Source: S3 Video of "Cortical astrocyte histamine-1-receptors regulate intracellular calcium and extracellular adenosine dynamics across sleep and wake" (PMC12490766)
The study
The authors ask how histamine, acting through the histamine-1-receptor (H1R), affects astrocytes in mouse visual cortex (V1), using calcium imaging in brain slices and recordings in sleeping and waking mice.

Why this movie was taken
It is part of a test of whether astrocytes' own H1R matters for their calcium response to histamine. It is a two-photon recording of an acute V1 slice from an H1R-floxed mouse (at least 4 weeks old). Astrocytes express the calcium sensor GCaMP6f (grey, brighter when calcium rises); some also received Cre-RFP to delete H1R (RFP not shown). White outlines: wild-type astrocytes; yellow outlines: H1R-knockout astrocytes, so both are in one field. Coloured patches are calcium events detected by AQuA software; the paper gives no meaning for individual colours. TTX in the bath blocks neuronal action potentials. "HA" at top left marks entry of 50 µM histamine. About 10 min, 0.71 frames per second; the printed clock appears to be min:s. Scale bar 50 µm.

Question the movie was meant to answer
Does calcium activity change after histamine is added, and how do white-outlined and yellow-outlined cells compare?

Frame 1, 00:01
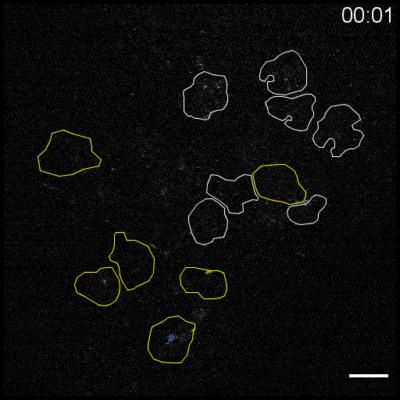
The system is a slice of mouse visual cortex in which each astrocyte fills its own territory with fine processes. Seven outlined wild-type astrocytes and six H1R-knockout astrocytes share the field, some touching. In the brain, histamine is released by neurons of the hypothalamic tuberomammillary nucleus, mostly during waking. H1R typically couples through Gq to phospholipase C, and the IP3 this makes releases calcium from the endoplasmic reticulum, which GCaMP6f reports as brightening. TTX blocks action potentials, so spike-driven neuronal input should contribute little. Histamine could still reach an astrocyte indirectly, through other cells that keep H1R, through spike-independent transmitter release or through gap junctions with neighbours. Having both genotypes in one slice, given the same drug, tests how much each astrocyte depends on its own receptor.

The astrocytes are now at rest, before histamine: GCaMP6f is dim in nearly every territory, as expected at low cytosolic calcium. The only clear detected event is a small one inside a single knockout cell, covering a fraction of its territory. It suggests that local spontaneous calcium release can occur without H1R, and that this cell's sensor works. A few faint spots in other cells of both genotypes may be minor activity or uneven resting fluorescence.

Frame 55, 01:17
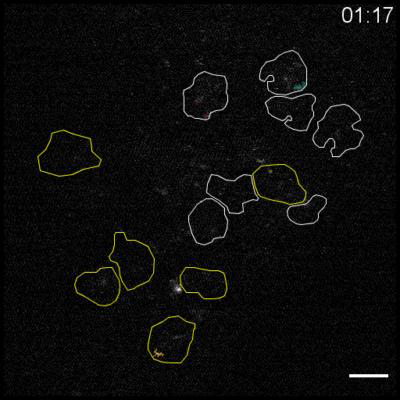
Still without histamine, the astrocytes of both genotypes produce spontaneous, local calcium events. Each covers a small part of a territory and has usually gone or moved elsewhere about 13 s later, and none fills a cell or travels as a wave into its neighbours. The uppermost wild-type cell is the busiest, with several separate sites active around 00:51–01:04. The knockout cell wedged between wild-type neighbours and the lowest knockout cell also fire repeatedly, now in the latter's periphery, whereas some cells of both genotypes stay nearly silent.

Because TTX is present, these events probably do not need neuronal spikes. In other work, such microdomain signals arise from IP3-receptor store release, calcium entry across the membrane or mitochondrial efflux; this movie cannot separate these sources. Their presence in knockout cells strengthens the earlier suggestion that resting activity does not require the cell's own H1R. Each cell's uneven baseline is the reference for judging its histamine response.

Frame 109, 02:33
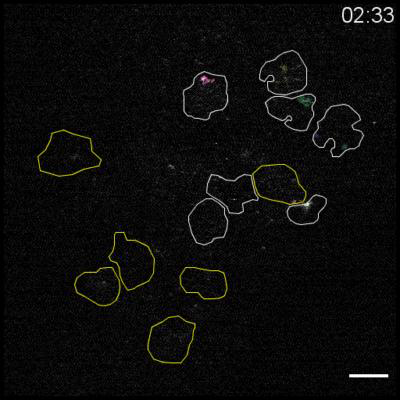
The astrocytes are still at their spontaneous baseline, with no histamine mark yet, but some resting events are larger and longer than the earlier notes described. In the uppermost wild-type cell, scattered small sites at 01:29 give way to one event across much of its lower half at 01:42, gone by 01:55, when the whole field is nearly quiet. The small wild-type cell touching the wedged knockout fires a streak from their shared border at 01:26–01:29, then lights up over about three quarters of its territory around 02:07–02:20, and by 02:33 only a bright focus remains at that border. Such growth probably reflects calcium-induced release recruiting nearby IP3 receptors, with pumps then clearing the calcium.

Knockout cells show only local, brief events here, the brightest a focus inside the wedged cell around 02:11. A tiny knockout signal beside the border focus could be coupling or merely overlapping processes. Resting activity varies more between cells than between genotypes: the uppermost, small and upper-left wild-type cells are busy, but the round cell, its neighbour and the right-hand cell are quieter than the wedged and lowest knockouts. Each cell's histamine response must therefore be judged against its own baseline.

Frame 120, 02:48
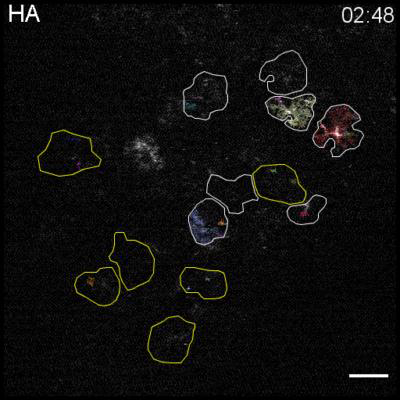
Histamine has now entered the bath, and the wild-type astrocytes are the first outlined cells to shift from local flickers to cell-wide calcium release. The mark appears between 02:42 and 02:45, when outlined cells still show only small events. By 02:48 the lower cell of the upper pair and its right-hand neighbour are lit across most of their territories, the latter brightest at a centre that is probably its soma and main branches. The round wild-type cell, nearly silent before, is active over much of its area. Large events occurred at baseline, but not in several cells at once, so this probably reflects H1R driving IP3-dependent store release.

The round cell's touching wild-type neighbour stays dark, which suggests cells responding separately to arriving drug rather than one spreading wave. An unoutlined patch, probably an astrocyte of unknown genotype, began brightening by 02:45. Knockout cells show only small, baseline-like events, but the other wild-type cells have not responded broadly either, so it is too early to compare genotypes.

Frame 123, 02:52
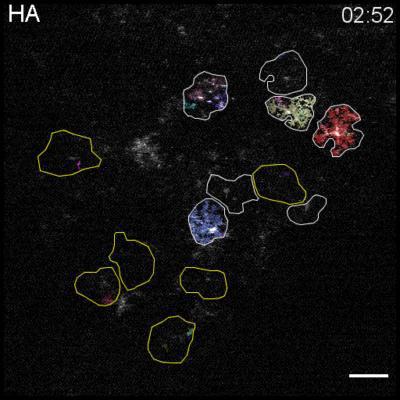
The wild-type response to histamine is now growing inside the responding cells and has reached a fourth cell. In the round cell, activity first concentrated on one side spreads through nearly the whole territory, about 50 µm wide, within about 4 s, and an intense focus appears on the other side at 02:49. The right-hand neighbour fills outward from its bright centre into the peripheral processes. This probably reflects IP3 and released calcium together recruiting further IP3 receptors. The upper-left wild-type cell instead ignites at several separate foci, which multiply by 02:52 and may be starting to merge.

The uppermost cell, the round cell's neighbour and the small wild-type cell remain largely quiet, and the last has lost its local event. Such staggering could reflect drug arrival, receptor level or store filling. Four of seven wild-type cells are now broadly active, whereas all six knockouts show no more than small, baseline-like events. That begins to favour a need for the cell's own H1R, but slower knockout responses remain possible.

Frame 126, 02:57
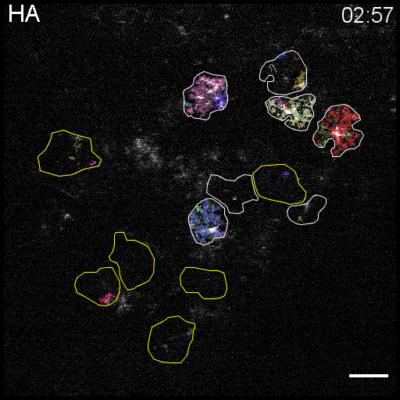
The wild-type response is still building, as the upper-left astrocyte goes from scattered release to cell-wide activation. Its separate foci expand and join until most of the territory is active by 02:55, as expected if H1R raises IP3 throughout the cell and neighbouring release sites then recruit one another. The three earlier responders stay broadly active, with new local events inside their territories and some thinning in the lower cell of the upper pair, so release and clearance probably now run side by side.

The uppermost wild-type cell starts at one edge around 02:55 and adds small sites by 02:57; given its busy baseline, this may or may not be histamine. The round cell's neighbour and the small wild-type cell show only a spot each.

Four knockouts have small events: the lowest cell's two sites peak at 02:54 and fade, while the lower-left cell's corner focus persists. None spreads cell-wide, so these could be spontaneous or weak indirect effects, and the genotype difference holds so far.

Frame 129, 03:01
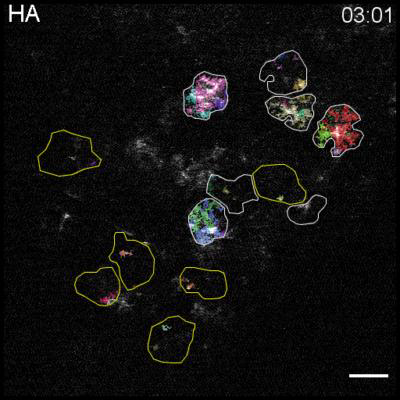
The wild-type astrocytes are now sustaining their histamine response by recruiting fresh release sites inside cells that are already active. In the round cell, a second event spreads across the half opposite its bright focus between 02:59 and 03:01, and the upper-left cell extends activity into its remaining edges, so its response now covers nearly the whole territory. This fits continued IP3 production, with neighbouring domains releasing and recovering out of step, though the movie does not measure IP3. The uppermost cell keeps only its edge focus, and the round cell's neighbour and the small wild-type cell show no cell-wide response, so the count stays at four of seven.

All six knockouts now show at least one small or fading site. Two that were quiet at 02:57 gain a focus from 02:58, and the wedged cell gains one at its border with the small wild-type cell. This scatter could be spontaneous or weak indirect drive from neighbours or other histamine receptors. What still separates the genotypes is spread: no knockout event becomes cell-wide.

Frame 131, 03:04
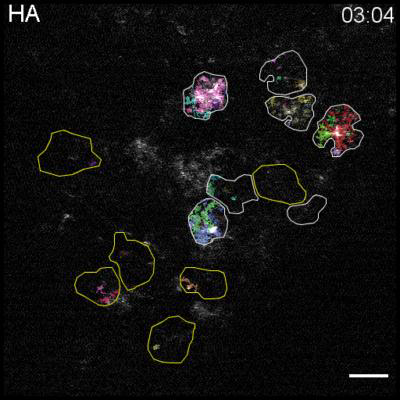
The first broad rise is breaking up in the earliest wild-type responder while others keep releasing, about 20 s after histamine's mark. The lower cell of the upper pair dims over most of its territory, probably because pumps now outpace release or its stores are running down; receptor desensitisation is also possible. Its right-hand neighbour thins in the periphery but keeps its bright centre, and the upper-left and round cells stay broadly active.

The round cell's neighbour, nearly silent until now, gains activity along the edge facing the active unoutlined patch, plus a small new site inside. This may be a late histamine response, or drive or overlapping processes from next door; it is not yet cell-wide.

Knockout activity stays local, but it is no longer just baseline. The lower-left knockout adds a site inward of its persistent corner focus and now has nearly a quarter of its territory active, and the cell below the round one expands its own focus; both exceed anything they did before the drug. Weak indirect drive could explain this, though brightening unoutlined processes beside these cells may add overlapping signal. The wedged knockout stays out of it: its focus fades together with a faint glow just across the border in the small wild-type cell. The genotypes still differ clearly in spread.

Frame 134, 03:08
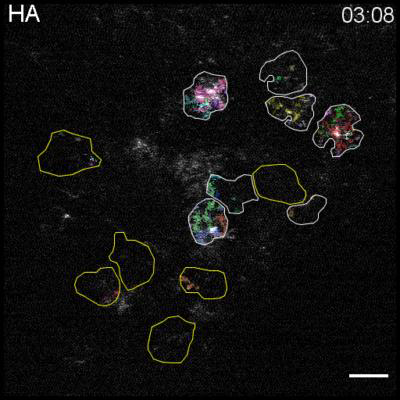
The wild-type astrocytes are moving from a single broad rise to repeated, out-of-step release in different parts of each cell. The lower cell of the upper pair was only between events: it dims further at 03:05, then lights up again along its centre and what are probably main branches by 03:08. Lasting store depletion or receptor desensitisation is therefore less likely there. Its right-hand neighbour loses one lobe while the opposite upper part strengthens, and the round cell opens a new site on one flank as its lower part thins. The upper-left cell's activity is shrinking back from its edges.

The round cell's neighbour keeps its edge activity but loses its inner site, and the small wild-type cell gains only a faint spot, so four of seven remain broadly active.

Knockout activity is mixed. The lowest cell's site vanishes by 03:06, the lower-left cell fades and the wedged cell is silent, but the cell below the round one keeps a chain of sites active along one end, about a fifth of its territory and its largest event so far. A knockout can thus release calcium for many seconds under histamine without the event becoming cell-wide.

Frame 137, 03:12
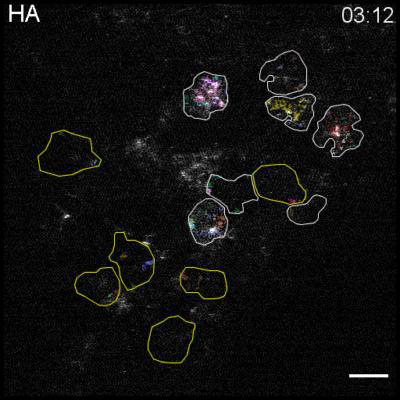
The wild-type astrocytes are keeping up their histamine response with less of each territory active at once, about 30 s after the mark. The round cell loses its widespread event within about 1.5 s, keeps its bright focus and one flank, then starts a new site on the opposite edge by 03:12. The right-hand neighbour's upper lobe goes quiet by 03:12, leaving mainly its bright centre, while the upper-left cell retreats inward. The lower cell of the upper pair does the opposite, re-expanding across much of its territory. Such desynchrony suggests local balances of release and clearance, probably with H1R drive continuing.

Knockout activity shifts from cell to cell. As the event in the cell below the round one fades, the upper cell of the touching pair, silent before the drug, gains two sites, one growing by 03:12. The wedged knockout also gains a focus at the small wild-type cell's border, after that neighbour's nearby spot peaked around 03:09. Coupling is possible, but one sequence could be coincidence. All knockout events remain confined.

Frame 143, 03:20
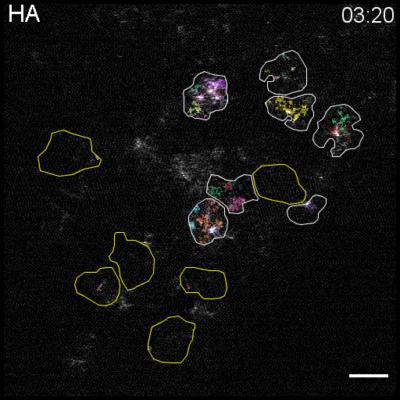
A late wild-type responder is now joining: the round cell's neighbour, which previously showed mainly edge activity, opens two separate sites by 03:16, one filling its lower lobe, and a third grows by 03:20. Appearing about 35 s after the mark, these separate foci resemble the upper-left cell's early response, so this is probably H1R-driven release beginning late rather than a wave entering from one border. Five of seven wild-type cells now have extensive or multi-site activity.

The earlier responders keep re-igniting: the round cell's flank event spreads through its centre by 03:16, and the right-hand neighbour's upper lobe, quiet at 03:12, fires again. Their release sites have evidently recovered enough to be reused.

The small wild-type cell lights up at its border with the wedged knockout at 03:19, after the knockout's focus has faded. Coupling is possible, but this border was also active before histamine. Knockout events remain small, and the lowest cell's brief central focus dies without spreading.

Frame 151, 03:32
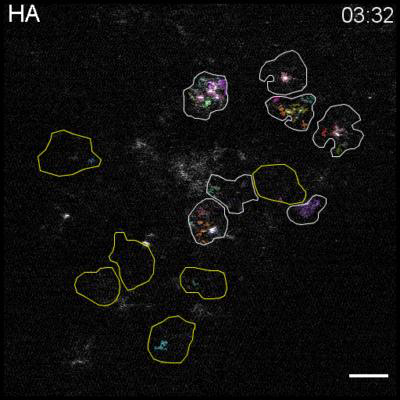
The small wild-type astrocyte turns its border focus into a cell-wide calcium release, the sixth of seven wild-type cells to become broadly active since histamine. The signal spreads inward from the edge shared with the wedged knockout, fills much of the territory by 03:25–03:27, then dims by 03:32 as clearance probably overtakes release. It made a similar event before the drug, so this one cannot be assigned to H1R with confidence. The wedged knockout gains only a tiny focus near that border around 03:26, so even if coupled, its neighbour's large event does not ignite it.

The round cell's neighbour loses its lower lobe by 03:25 while activity spreads on the opposite side to a peak of about 60% of its territory, then falls nearly quiet by 03:30, about 15 s after its first broad sites. The uppermost cell develops a bright central focus, probably its soma, from about 03:27. Earlier responders break into smaller patches around persistent bright centres.

Knockouts, including the lowest cell's new site at 03:30, remain local, preserving the genotype difference in spread.

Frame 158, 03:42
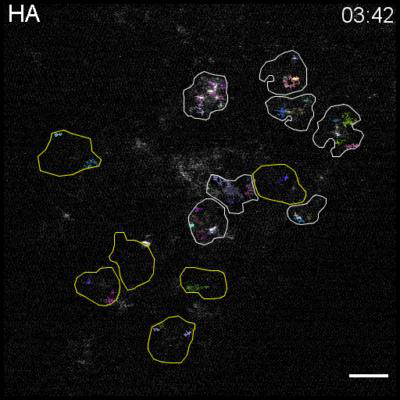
About a minute after the mark, the wild-type astrocytes are still re-firing. The round cell's neighbour, nearly quiet at 03:30, releases calcium across most of its centre by 03:37, then dims by 03:42 as a new site opens at its border with the wedged knockout. Its stores evidently still held releasable calcium. The small wild-type cell's broad event collapses by 03:33, but a focus starts at its opposite end by 03:37. In the uppermost cell, activity spreads from the central focus into what are probably nearby branches, while the upper-left cell thins to its bright foci.

Knockouts are also active, together more than at any moment before the drug: five of six show new sites or growth of existing ones, including a streak along one edge of the cell below the round one, strongest at 03:39–03:40. The wedged knockout's new focus lies inside its territory, away from that border, so simple spread from its neighbour is unlikely. Even so, the largest knockout event covers only about a quarter of a territory. The genotypes differ in extent of release rather than in its presence.

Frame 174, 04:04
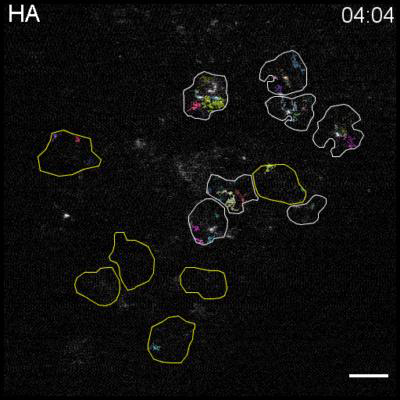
About 80 s after histamine's mark, the wild-type astrocytes still release calcium in successive regional events, and in the round cell's neighbour one event travels. It starts at one corner beside the wedged knockout by 03:46, just after the earlier central signal has cleared, and its front reaches the far end by about 03:49. That is nearly 40 µm in roughly 3 s, or about 10–15 µm/s, consistent with neighbouring IP3-receptor sites igniting in turn. Recovery follows more slowly: the starting side goes quiet by 03:53–03:57 while the far end stays lit. A separate event fills its lower lobe by 04:04. The upper-left cell, thinning earlier, re-fires across much of its lower half from 04:00. The right-hand neighbour shrinks toward its bright centre before opening a peripheral site, and the small wild-type cell makes only a local event that fades.

The wedged knockout fires several separate small foci, but none becomes a comparable travelling event. The lower-left knockout has about a fifth of its territory active around 03:50–03:53, and the lowest knockout makes a brief streak at 03:53; both stay local, and three of six knockouts are nearly silent by 04:04. The genotype difference in spread therefore persists.

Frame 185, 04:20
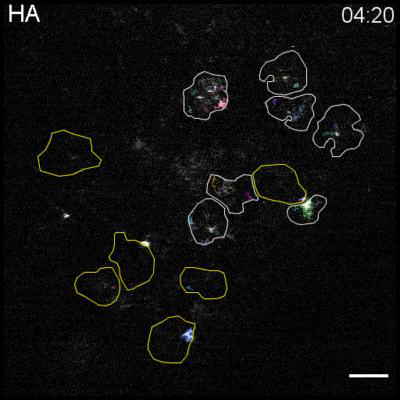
About 95 s after the mark, most wild-type astrocytes are returning to local calcium release, as each event recruits less of the cell. The upper-left cell's large lower event is joined by an upper site at 04:07, but both fade by 04:14, leaving a smaller focus growing at one edge. The round cell and the upper three keep bright centres with brief patches. Falling IP3 production, receptor desensitisation or partly drained stores could explain this.

The small wild-type cell is the exception: its border site beside the wedged knockout ignites by 04:07, fills much of the territory by 04:10, then narrows by 04:20. This is its third large event from that region, the first before histamine, so it probably has an excitable hotspot that does not need the drug, although histamine could make it fire more often. The wedged knockout again shows only small foci, including one at the corner touching the hotspot.

The lowest knockout now releases strongly at one edge, from about 04:14 to 04:20. It can evidently produce a bright signal, so weak sensor expression is an unlikely explanation for its limited spread. A bright flash on the outline of the upper cell of the touching pair at 04:20 straddles the boundary, so it may belong to an unoutlined process next door.

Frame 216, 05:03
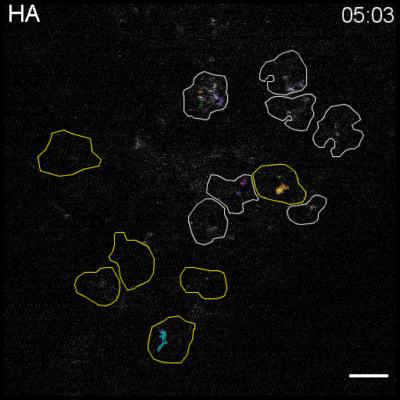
The cell-wide phase of the wild-type response has largely ended, about 140 s after the mark. The round cell fires several sites until about 04:46, then falls nearly silent, and the lower cell of the upper pair and its right-hand neighbour lose all but faint centres. The upper-left and uppermost cells still make small, shifting events. If histamine is still present, as its label suggests, this decline probably reflects receptor desensitisation or drained stores.

The exceptions are brief. The round cell's neighbour fires across the half facing the wedged knockout at 04:27, loses that event by 04:34, and lights a smaller border site at 04:52. The small wild-type cell's border hotspot re-ignites by 04:42, its fourth large event. The knockout's adjoining corner lights with it, as at 04:20, which is consistent with coupling or overlapping processes.

The wedged knockout keeps firing separate foci, one enlarging by 05:03, when the lowest knockout also gains a streak. These are now among the field's largest events, so by the end of this interval the genotypes no longer differ clearly in the size of single events. Their main difference was the early, cell-wide rise.

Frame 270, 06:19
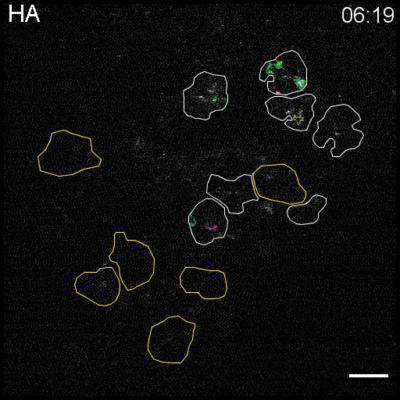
By about 3.5 min after the mark, the wild-type astrocytes have settled into repeated local calcium release, with no return of the coordinated, cell-wide rise. The round cell and its upper-right wild-type counterparts fire again after near silence, so lasting store depletion, which I offered earlier, is now less likely. Receptor desensitisation or falling IP3 drive fits better, though neither is measured. The round cell's neighbour twice lights a branching region, at 05:16 and 05:54, probably along its main processes, and the uppermost cell, busy before the drug, has two large separate sites by 06:19.

The small wild-type cell changes pattern: its event at 05:16 starts in the lobe away from its border hotspot, spreads into the middle of the cell by 05:29 and fades, and a smaller one appears inside it at 05:54. The wedged knockout's adjoining corner is active at 05:29 although the hotspot is dark, so it can fire independently of it.

The lowest knockout makes a bright central event around 06:07 that stays confined, and by 06:19 the knockouts are nearly silent. Over this interval knockout activity as a whole is close to its pre-drug level. Several wild-type cells are not back at theirs: the round cell's neighbour, nearly silent before histamine, now averages about a tenth of its territory active, and the upper-left cell and the lower cell of the upper pair each have at least twice their former active area. Some receptor drive may therefore persist.

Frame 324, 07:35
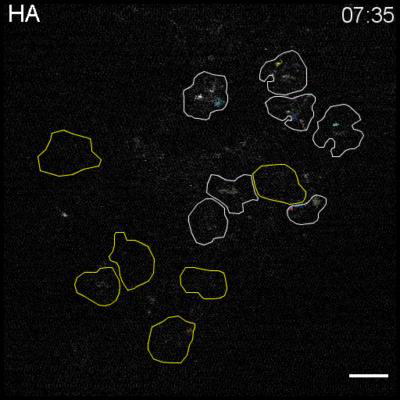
The astrocytes remain in local, unsynchronised calcium release almost five minutes after the mark, and no cell-wide rise returns. One of the larger events spreads across the upper part of the upper-left wild-type cell at 06:45 but breaks into small foci by 06:57, so stores there can still support a regional release. The round cell, one of the first responders, is nearly silent after 06:32.

Some sites are reused. The round cell's neighbour lights its branching centre again at 07:10. The small wild-type cell fires then too, but in the lobe away from its border hotspot; a faint spot in the wedged knockout's corner appears at the same time, some distance from that event, so coupling through the hotspot is not needed to explain it.

Five knockouts, including the wedged one, make brief local events between 06:32 and 06:57, and nearly all are quiet by 07:23; their overall activity is at or below its pre-drug level. The round cell and its right-hand counterpart are also near their quiet baselines, but the round cell's neighbour, the upper-left cell and the lower cell of the upper pair remain more active than they were before histamine. This fits a weakened receptor drive that has not ended in every cell: in HEK cells, H1R signalling falls from a peak to a maintained plateau while histamine stays on [PMC4092854]. Slow drift in cell excitability could also contribute.

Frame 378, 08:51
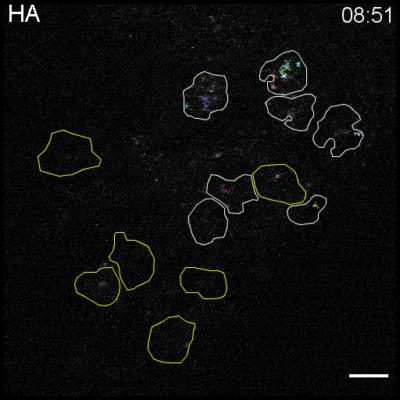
About six minutes after histamine's mark, astrocytes of both genotypes are still making local, out-of-step calcium events, and none becomes cell-wide. The strongest is in the uppermost wild-type cell, where a bright central event, probably over the soma and main branches, fills more than a third of the territory around 07:52. The round cell's neighbour lights its branching centre at 07:44 and again, smaller, at 08:01.

The most informative cell is the wedged knockout: a focus inside its territory at 08:01 becomes several adjoining bright sites by 08:13, while a second site lights along its lower edge around 08:09; then all shrink to a faint spot. The central sites lie away from the small wild-type cell, so entry from that neighbour is unlikely. A cell without H1R can evidently recruit nearby release sites, probably through intact store release, yet even this, its largest event so far, covers only about a quarter of its territory.

Three other knockouts each fire a brief focus around 08:39 and are nearly quiet by 08:51. The round wild-type cell makes one focus at 08:13, so its near silence was not permanent store exhaustion. The uppermost cell ends with a larger central event, much like its pre-drug activity. Most cells are now near their own baselines; the round cell's neighbour is the clearest exception, still well above its near silence before the drug. The genotype contrast rests mainly on the early response.

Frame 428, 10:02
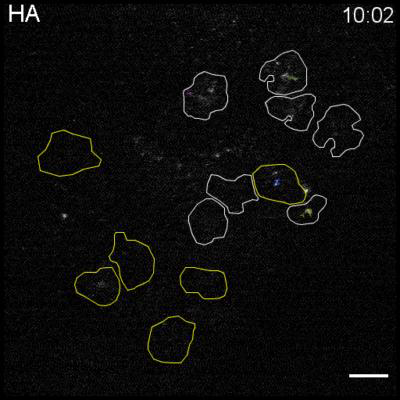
The recording ends with astrocytes of both genotypes still making local, self-limited calcium releases, more than seven minutes after histamine's mark, and no cell-wide rise returns. The largest event covers nearly half of the uppermost wild-type cell, mainly its upper part, around 09:13 and has shrunk by 09:27, much like its pre-drug bursts, while the round cell, an early strong responder, stays almost silent. The wedged knockout keeps re-firing separate sites, two at 09:15 and a strip along its upper edge at 09:27, so its release machinery works without H1R. The lowest knockout fires an edge site and two smaller ones at 09:05–09:11, and the cell below the round one a focus at 09:11–09:14; then most knockouts are quiet. At 10:02 a spot lights on the wedged knockout's outer edge while the small wild-type cell's border hotspot is dark, so this pairing gives no support for coupling.

Overall, histamine was followed by a transient broad rise in most wild-type cells, clearest in five, since the small cell's event had a pre-drug precedent. No knockout rise became cell-wide, although four knockouts showed a modest increase in local events in the first minute. This suggests that astrocytes need their own H1R for the broad response, but not for local release. Uneven baselines and a single slice limit this conclusion.

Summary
Astrocytes in this V1 slice each occupy their own territory and release calcium locally, reported by GCaMP6f. H1R typically couples through Gq and IP3 to store release, so histamine should add a cell-wide drive to this resting activity.

Before histamine (00:01–02:42), both genotypes made local events with TTX present. Activity was uneven: three wild-type cells were busy, but the round cell, its neighbour and the right-hand cell were quieter than two of the knockouts. The small wild-type cell made one large event around 02:07–02:20. Histamine was marked at 02:44. Three wild-type cells became broadly active by 02:48 and a fourth by 02:52–02:55. The round cell's neighbour joined around 03:16, and the small wild-type cell filled by 03:25.

Responders then re-fired out of step, probably because domains released and recovered separately. Events shrank by about 04:20, and the cell-wide phase had largely ended by 05:03 although the histamine label remained. This fits receptor desensitisation or falling IP3, neither of which was measured. Knockouts fired only local events throughout. From 05:03 to 10:02, knockout activity was close to its pre-drug level, while some wild-type cells, above all the round cell's neighbour, stayed more active than before the drug.

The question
Calcium activity rises after histamine, mainly in wild-type astrocytes. In the first minute, detected events cover on average about 36% of a wild-type territory, against 3% before; in knockouts the figures are about 4% and 2%. Four early wild-type responders reach over 90% of their territory and a fifth about 60%, whereas no knockout event exceeds about a quarter. The strongest responders were mostly cells that had been quiet, so baseline activity does not explain the contrast. The uppermost wild-type cell never responds broadly, and the small one is ambiguous because it fired similarly before the drug.

The movie answers the question partly: it clearly shows the early contrast in spread, suggesting that astrocytes need their own H1R for the broad response. Four knockouts did make more local events than before, which could be weak indirect drive, or overlapping signal from unoutlined processes that brightened around them. In the study's companion noradrenaline recording (another field and sensor), six of eight H1R-knockout astrocytes light up across most of their territory, so losing H1R does not remove the machinery for cell-wide release. Most knockouts here lie in one part of the slice, although the wedged one sits among wild-type cells, and this is a single field.

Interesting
1. The wedged knockout stays local while touching two active wild-type cells. Its corner lights with the small cell's border hotspot at 04:10–04:20 and 04:42, but also fires when the hotspot is dark (05:29, 07:10), and barely lights during the large event at 03:27. Coupling, if any, is too weak to ignite it; overlapping processes or coincidence are as likely. Gap-junction block and two-colour membrane labelling would test this.

2. Wild-type cells start at different times, from about 3 to 32 s after the mark, and touching cells are not synchronised. Receptor level, store filling or drug access could differ. The stagger is clear, its cause a guess. Repeated local histamine uncaging, followed by H1R staining of the same cells, would separate these.

3. The broad response fades within about 2.5 min, yet regional release persists, and the round cell's neighbour, nearly silent before, averages several times its former activity to the end. This argues against lasting store exhaustion and suggests receptor drive that weakens without ending everywhere; in HEK cells, H1R signalling drops to a maintained plateau under continued histamine [PMC4092854]. I am moderately confident, since bath concentration was not measured and slow drift is possible. A vehicle-only recording, a second histamine pulse and an IP3 sensor would test this.

